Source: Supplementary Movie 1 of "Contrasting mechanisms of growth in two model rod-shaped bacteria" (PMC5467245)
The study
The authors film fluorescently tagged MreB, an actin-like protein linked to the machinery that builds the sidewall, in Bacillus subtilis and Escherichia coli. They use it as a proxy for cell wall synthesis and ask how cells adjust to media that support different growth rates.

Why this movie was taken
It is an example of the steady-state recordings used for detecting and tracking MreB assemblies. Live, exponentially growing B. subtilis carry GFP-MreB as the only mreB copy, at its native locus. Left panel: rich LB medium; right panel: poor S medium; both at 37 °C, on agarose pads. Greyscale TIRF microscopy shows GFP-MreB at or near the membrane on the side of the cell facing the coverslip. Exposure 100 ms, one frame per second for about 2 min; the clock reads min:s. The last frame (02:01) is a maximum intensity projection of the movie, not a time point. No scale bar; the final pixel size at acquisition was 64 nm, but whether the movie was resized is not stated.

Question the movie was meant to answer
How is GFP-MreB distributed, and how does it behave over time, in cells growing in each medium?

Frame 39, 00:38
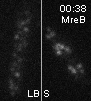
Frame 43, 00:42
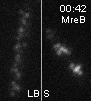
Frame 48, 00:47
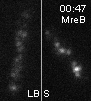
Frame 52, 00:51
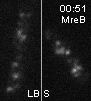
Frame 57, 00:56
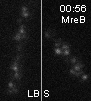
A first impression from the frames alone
Two opposed MreB assemblies stay unresolved longer than simple passing predicts, as if an encounter stalls them. Frames: foci from opposite flanks form a band at 00:41 and a bright patch at 00:42, which tightens to one spot by 00:47 and opens only at about 00:50-00:51. Inference: two spots blurred to roughly 250-300 nm and closing at about 80 nm/s (the ~40 nm/s noted for S tracks, doubled) should overlap for only about 3-4 s, yet they stay together about 8 s while flanking assemblies keep moving. Opposed machines may slow, jam or briefly couple when their tracks meet. The alternative is that more than two slow assemblies, or a newly arrived one, share the spot.

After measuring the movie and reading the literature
One MreB merge lasts as long as passing predicts
In one event, two groups of MreB moving in opposite directions around a bacterium blur into one spot for about seven seconds, which is what free passing at their measured speeds should give, although one group's path afterwards is unclear.

MreB patches in Bacillus subtilis circle the cell in either direction, carried by cell-wall synthesis. The first reader saw two opposed groups merge for about 8 s, expected 3-4 s, and suggested that the meeting stalls them.

The merge is real. In this one event, patches approach from both flanks, fuse and reopen. The profile across the cell has a single peak for 7 s, frames 43-49, with no repeated frames and slight saturation.

The expectation was too short. Two blurred spots are indistinguishable while approaching and again while separating; the first estimate counted one side. Spot width and projected approach speeds of 30 and 33 nm/s give about 7 s. Simulations that use only the approach, on a round cell, give 7-9 s. Halting both partners for 4 s would give about 11 s. The rightward patch emerges on time, within -0.7 to +1.6 s, and the arms cross as nearly straight lines. In 1 of 3 other movies opened, a comparable Mbl crossing lasts 8 s against about 9 s predicted. So 2 of 2 events that could be predicted agree with passing. The other media and E. coli were not tested.

Two results limit this. Overlap time alone does not exclude a 2 s halt of one partner. And the leftward branch lingers near -2 px from frame 50, falling steadily further behind its predicted path, by over 9 s at frame 57. On two rows the left-side peak does reach -2.5 to -3 px, and a rightward branch leaves the same place, so I infer that a fading patch and another patch are confused there. Unmerged neighbours also slow late in their traverse. Slowing or reversal of the left partner remains possible, at about 15%. More than two patches are present, but they are not needed to explain 7 s. A free-path fit gave a stop-and-jump for the rightward patch inside the blur; positions there are not separable, so I set it aside.

The source paper already reports crossings in 7% of 312 traces and pauses under 2%, and warns that one spot may hold several assemblies; its speed figures agree with mine. Hussain and colleagues report that MreB and Mbl paths frequently cross. Middlemiss and colleagues consider collisions as a cause of reversals and disfavour them. What is seen here is ordinary crossing timing; what happens between the machines is untested.

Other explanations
1. Both machines stall for 2 s or more: about 0.03. Against: 7 frames observed where 9 or more are expected; right-mover on time.
2. Only the left partner slows, halts or reverses during or after the meeting: about 0.15. For: lagging branch; fitted left speed falling to 21-27 nm/s. Against: the delay keeps growing instead of being a pause with resumption; unmerged flanking tracks also slow late, though projection should account for part of that; a third patch shares the row.
3. Three or more patches share the spot: likely true as well, but not needed for 7 s; compatible with passing.
4. Bounce with exchanged directions: not separable by one colour; axial offsets and straight arms favour passing. About 0.02.
5. Splicing or saturation: against.

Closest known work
PMC5467245 (source; opened): reports crossings in 7% of traces and pauses <2%. Same movie type; no dwell times found.
PMC5854468 (opened, passages): nearest outside paper; MreB and Mbl trajectories close in time frequently cross (Fig. 1C, video 1). Same phenomenon, no encounter timing in the passages read.
PMC11208587 (opened, passages): frequent pauses and reversals; collision between elongasomes raised as a cause and disfavoured because isolated filaments reverse. Differs: single-molecule tracking in vertical cells.
PMC6355991 (opened, passages): filament length does not correlate with speed; nothing on encounters in those passages.
What is left as new: only the timing of one or two crossings, which matches passing.

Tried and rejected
The first straight-line delay put the right-mover 1.6 s early; correcting for cell roundness makes it on time, so I withdraw "early". Earlier simulations used assumed speeds; a check uses approach-fitted speeds and shows that one-sided 2 s halts are not excluded. A stall parameter fitted negative (-7 to -8 s): misfit, not used. Free-knot tracks gave the right-mover a slow-then-jump path (8 or -4, then 85-95 nm/s), which taken literally looks like a stall; the spots are degenerate there, so it is not used. Two- and three-spot models leave larger residuals. Mbl M9SE alignment failed twice.

